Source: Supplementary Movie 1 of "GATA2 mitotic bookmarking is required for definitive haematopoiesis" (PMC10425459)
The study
The authors ask which blood-forming (hemogenic) transcription factors, among GATA2, GFI1B and FOS, stay on or leave chromatin during mitosis, and whether this matters for blood development. They use live imaging, ChIP-seq and mouse models.

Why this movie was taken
It is the GATA2 film in a set comparing the three factors. Human dermal fibroblasts in culture were co-transduced with mCherry-GATA2 (red, the overexpressed fusion protein) and H2B-mTurquoise (blue, DNA); overlap of the two looks magenta. Widefield time-lapse, one image every 10 min, clipped around one cell division. The printed clock runs from 0 to 200 min. Only a red and blue merge on black is evident in the frames supplied; the legend also mentions phase contrast, which is not evident there. The scale bar is probably 10 µm, as in the matching figure.

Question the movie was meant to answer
Where is the GATA2 signal relative to the DNA before, during and after cell division, and does this change?

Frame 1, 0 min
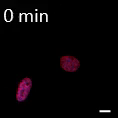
GATA2 is a zinc-finger transcription factor that binds GATA motifs and helps switch on blood-forming genes. Human dermal fibroblasts are not blood cells, so here it is supplied as an overexpressed mCherry fusion, while H2B-mTurquoise is built into nucleosomes and marks the DNA. In interphase, nuclear import keeps such a factor in the nucleus, where it typically binds and releases chromatin within seconds. Mitosis tests that hold: chromosomes condense, most transcription stops, and the nuclear envelope breaks down, so a factor that is not retained can spread through the cytoplasm. The film asks whether GATA2 stays with the chromosomes or leaves, and when any lost association returns.

Both cells are now in interphase, with smooth-edged, oval nuclei and no condensed chromosomes. mCherry-GATA2 fills each nucleus together with H2B, and the surrounding cytoplasm is dark, so GATA2 is overwhelmingly nuclear. The elongated nucleus has small areas poor in GATA2, probably nucleoli. It is also brighter than its rounder neighbour, plausibly because transduced cells carry different transgene doses. Overlap at this stage does not prove DNA binding, since an intact envelope would also confine unbound GATA2 to the same space. Which cell will divide cannot yet be told.

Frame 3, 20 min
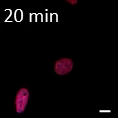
Both fibroblasts are still in interphase, and their nuclei move with them as the cells probably crawl. The elongated nucleus has travelled roughly along its long axis by nearly one scale bar, about 9 µm if the bar is 10 µm, a plausible speed for a fibroblast. Its rounder neighbour has moved less and in a different direction, so stage drift alone cannot explain both. A third GATA2-positive nucleus is just entering view.

GATA2 remains confined to the nuclei with H2B, and the cytoplasm stays dark, as expected while the envelopes are intact and import continues. The elongated nucleus keeps its distinct GATA2-poor spot in the same relative place, and the spot is poor in H2B too, which supports a nucleolus. Nucleoli usually disassemble as cells approach envelope breakdown, so this cell has probably not reached late prophase. The rounder nucleus has kept its size and brightness in both markers and has only changed outline a little, so nothing yet signals mitosis.

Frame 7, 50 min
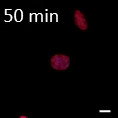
The fibroblasts are still in interphase and mobile. The elongated nucleus has travelled more than 20 µm along its long axis, if the bar is 10 µm, and has almost left view, while the third cell's nucleus has come fully in by a similar distance. The rounder nucleus between them has shifted only about 5 µm the opposite way, so the cells are probably crawling independently.

The new nucleus shows much less H2B relative to GATA2 than the others, as expected if each cell took up the two transgenes independently.

In the rounder nucleus, GATA2 still fills the nuclear area against a dark cytoplasm, so its envelope is probably intact. A small region is richer in H2B, perhaps compact chromatin, yet GATA2 there is about as strong as elsewhere in the nucleus, so the factor is not excluded; it simply does not rise with the extra DNA. Widefield blur limits this reading. The nucleus has kept its size, and no chromosomes have condensed, so it shows no progress towards mitosis. Because it remains central, it is the likeliest cell to divide.

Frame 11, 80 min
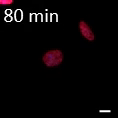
The fibroblasts in view still appear to be in interphase. GATA2 and H2B share the central nucleus, the cytoplasm remains dark, and there are no chromosome arms or sharp compaction. Its area is the same as at 50 min. Strong condensation usually takes only tens of minutes, so 80 min without it is still compatible with a later division.

The H2B-rich patch has travelled with this nucleus for 30 min, keeping its relative place and standing out more clearly, so it is probably a real chromatin domain. Compact heterochromatin fits, and a nucleolus does not, since that should be poor in H2B. GATA2 within the patch matches the rest of the nucleus, so the factor neither avoids this domain nor accumulates with its extra DNA.

The central nucleus has moved about 7 µm and the third about 10 µm in a different direction, in keeping with independent crawling, while the elongated one has left. A newcomer at the edge is much brighter in both markers. It could carry a higher transgene dose or have compacted chromatin, but too little of it shows to tell, so the central cell's position remains only weak evidence that it will divide.

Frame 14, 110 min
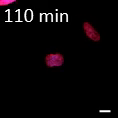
The central fibroblast has probably begun mitosis, condensing its chromosomes late in prophase or early in prometaphase. Its nucleus stayed smooth and rounded through 100 min. By 110 min its area had fallen by about a fifth, its outline had become notched and blocky, and both H2B and GATA2 had brightened. This fits condensin-driven compaction, which packs the same DNA into less space, and cell rounding may add to it. The third nucleus kept its shape and brightness, so a general change in focus or exposure is unlikely.

The cell's total GATA2 signal is unchanged, so the factor has become more concentrated as the nucleus shrank, neither lost nor newly made. GATA2 is still with the DNA and the cytoplasm remains dark, so no release is visible yet. H2B has brightened more than GATA2, especially in the middle, as condensing chromatin would; its ratio to GATA2 can therefore rise without any release. The merge cannot show whether the envelope is still intact, so chromatin retention and simple confinement both remain possible. The central cell is now clearly the best candidate to divide.

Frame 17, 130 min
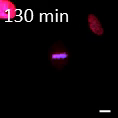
The central fibroblast has entered metaphase, and GATA2 has split into two pools. By 120 min H2B marked a ragged band with protruding chromosomes, and by 130 min a tight plate about 13 µm long, seen edge-on. Kinetochore-microtubule attachments and chromosome-arm motors probably drove this alignment.

A GATA2 haze first appears around the chromosomes at 120 min, so the envelope had broken down by then, and the dark cytoplasm at 110 min favours late prophase for that frame. The haze reaches some 27 µm along the spindle axis. H2B has almost no matching halo, so the haze is mostly released GATA2, not blur from the plate. Signal off the chromosomes makes up roughly a third of the visible GATA2 at 120 min and up to about 40% at 130 min, a substantial release.

With confinement gone, GATA2 on the plate is still at least five times brighter than in the haze, so much of it is retained. In the companion film of GFI1B, metaphase chromosomes show little signal above the cytoplasm. The merge cannot show whether GATA2 binds GATA motifs; for many factors, including its relative GATA1 among those enriched on mitotic chromosomes, such visible binding is thought to be largely non-specific (PMC6353955).

The very bright neighbour has a smooth outline and a dark, nucleolus-like spot, so high transgene dose explains it better than mitotic compaction.

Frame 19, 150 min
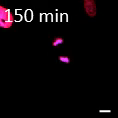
The fibroblast has separated its sister chromatids, and GATA2 is concentrating on both daughter chromosome sets. By 140 min two parallel plates lay about 5 µm apart, so separase had probably cut cohesin shortly before. By 150 min the sets were about 16 µm apart and tilted, which fits late anaphase or telophase; spindle elongation probably did much of the separating. Cytokinesis cannot be judged without a visible cell boundary.

Return of the released factor was already under way at 140 min: the haze held about a quarter of the visible GATA2, down from 40% in metaphase, and by 150 min it had almost gone. The cell's total GATA2 signal stayed level while the chromosome-associated part rose, so this is redistribution, not new synthesis. Falling CDK1 activity and dephosphorylation could restore DNA binding. In HeLa cells nuclear pores finish assembling about 15 min after anaphase onset (PMC9849139), so import is unlikely to explain the first return, in early anaphase, but could contribute by 150 min. The slight GATA2 fringe lies on the same-facing side of both sets, as a small offset between channels would produce.

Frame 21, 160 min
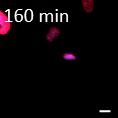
The upper daughter has begun to rebuild an interphase-like nucleus, while its sister lags. Its chromatin now covers about 1.7 times the area and has dimmed sharply in both markers, whereas the lower set remains compact and bright. Chromatin decondensation and flattening of the daughter would spread the same molecules thinner. The upper daughter's total GATA2 signal is in fact unchanged, so the dimming is dilution over a larger area, not loss of GATA2; tilting face-on could add to the spread.

GATA2 remains with the DNA in both daughters and the cytoplasm is dark, so its return has held, and the two sets carry nearly equal amounts. In the upper one it fills the wider outline, probably helped by import through a re-formed envelope. It also looks stronger relative to H2B there, but H2B is stable in nucleosomes and a real loss within 10 min is unlikely; thinly spread H2B probably falls below what the display shows. The daughters are now about 23 µm apart, up from 16, probably through spindle elongation and then cell spreading.

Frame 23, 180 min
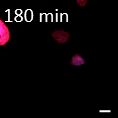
The lower daughter has now followed its sister into nuclear rebuilding. Its chromatin was still bright and only slightly broader at 170 min, but by 180 min it had rounded up, covered roughly half as much area again as at 160 min, and dimmed in both markers. It now resembles the upper daughter at 160 min, a lag of about 20 min. This repeat favours decondensation and nuclear spreading over tilt or focus as the cause of the earlier dimming. Each daughter's total GATA2 signal has stayed level, so bleaching or degradation is unlikely.

The upper nucleus has also spread and dimmed further. GATA2 stays with the DNA in both daughters and the cytoplasm remains dark. H2B still stands out in the lower nucleus and has faded in the upper one, as expected if compact chromatin shows H2B well and spread chromatin does not; it need not mean that the sisters differ in GATA2 or H2B content.

The daughters stayed roughly 25 µm apart (about 27 µm at 170 min, 24 µm at 180 min) while both shifted about 7-8 µm the same way. Separation has therefore nearly stopped; a lingering intercellular bridge might couple them, but none is visible.

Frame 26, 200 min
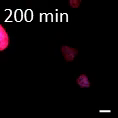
Both daughters are now in early G1 and are probably moving as spread cells while their nuclei finish remodelling. Nuclear expansion has slowed. The upper nucleus has changed shape more than area, becoming roughly triangular, perhaps because the cytoskeleton pulls on a still-soft nucleus. The lower one has broadened slightly and become mottled, with H2B-rich patches, as expected while chromatin domains and nucleoli re-form.

The sisters travelled about 16-18 µm in roughly the same direction in 20 min, about twice their earlier speed, while the neighbours still partly in view moved much less. Their spacing changed from about 24 to 23 to 26 µm, so any bridge is not holding them rigidly.

GATA2 stays within both nuclei against a dark cytoplasm, though with envelopes probably closed this no longer tests DNA binding. The sisters hold nearly equal total GATA2, so division has shared the factor about evenly. The upper sister still shows less H2B relative to GATA2, probably because its chromatin is more spread. Overall, GATA2 was concentrated on chromosomes throughout mitosis, but a substantial part, roughly a third or more of the visible signal, was released temporarily around metaphase.

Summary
GATA2 is held in the interphase nucleus by import, so only mitosis, when the envelope opens, tests its hold on chromatin. Through 100 min, the fibroblast that later divides kept mCherry-GATA2 and H2B together in a smooth nucleus of steady size while it and its neighbours moved, probably by crawling. By 110 min its chromatin was condensing with no loss of GATA2, and by 120 min GATA2 haze around the chromosomes showed that the envelope had broken down. At 130 min the chromosomes formed a metaphase plate with strong GATA2 signal, while haze held up to about 40% of the visible GATA2. Sister chromatids had separated by 140 min and the haze was already shrinking; by 150 min it had nearly gone and GATA2 was concentrated on both chromosome sets. The cell's total GATA2 signal stayed level meanwhile, so released factor returned, probably first by rebinding as CDK1 activity fell, with import possibly helping later. One daughter nucleus had expanded and dimmed by 160 min and the other by 180 min. By 200 min both looked like early G1 nuclei with GATA2 inside, in nearly equal amounts. Decondensation, rather than GATA2 loss, best explains the dimming, because each daughter's total GATA2 signal hardly changed as its area grew.

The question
GATA2 overlapped the DNA throughout, and a substantial fraction left the chromosomes temporarily. It was nuclear before division (0-110 min), concentrated on chromosomes with surrounding haze at 120-140 min, and almost wholly on the daughter chromosomes from 150 min. The 130 min frame is the key evidence for retention, with the plate at least five times brighter than the haze; 140-150 min shows recovery. In the companion films, GFI1B spreads through the cytoplasm with little signal on metaphase chromosomes, and the GATA2 mutant C373R disperses, so a strong plate signal is not simply what any fusion gives. The movie answers the location question clearly for this cell, but how much is retained only roughly: H2B shows almost no matching halo, so the haze is not blur, yet the display hides very dim signal, and the true released share may be larger. One overexpressing cell, without separate channels, cannot establish endogenous behaviour, site-specific binding or a role in blood development.

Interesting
1. GATA2 began to return by 140 min, when the sister plates were only about 5 µm apart, before nuclear pores would be expected to work. Rebinding may therefore precede nuclear reassembly. Confidence is moderate; one-minute imaging with an envelope marker and an mCherry-NLS control would separate binding from import.

2. The sister nuclei expanded about 20 min apart, though they carried similar GATA2 and H2B signal at 150 min. They may differ in spreading or envelope assembly. The lag is fairly secure in this pair, but its generality is not. The earlier sister's weaker H2B is probably a display effect of spreading. Z-stacks of many divisions, with separate channels and a lamina marker, would test this.

3. An H2B-rich patch persisted in the mother nucleus to 100 min, clearest from 40 min, yet its GATA2 matched the rest of the nucleus. It could be heterochromatin whose extra DNA recruits no extra GATA2, perhaps an inactive X if the donor was female. Confidence is low to moderate; confocal imaging with H3K9me3 or H3K27me3 staining and XIST RNA-FISH would test it.

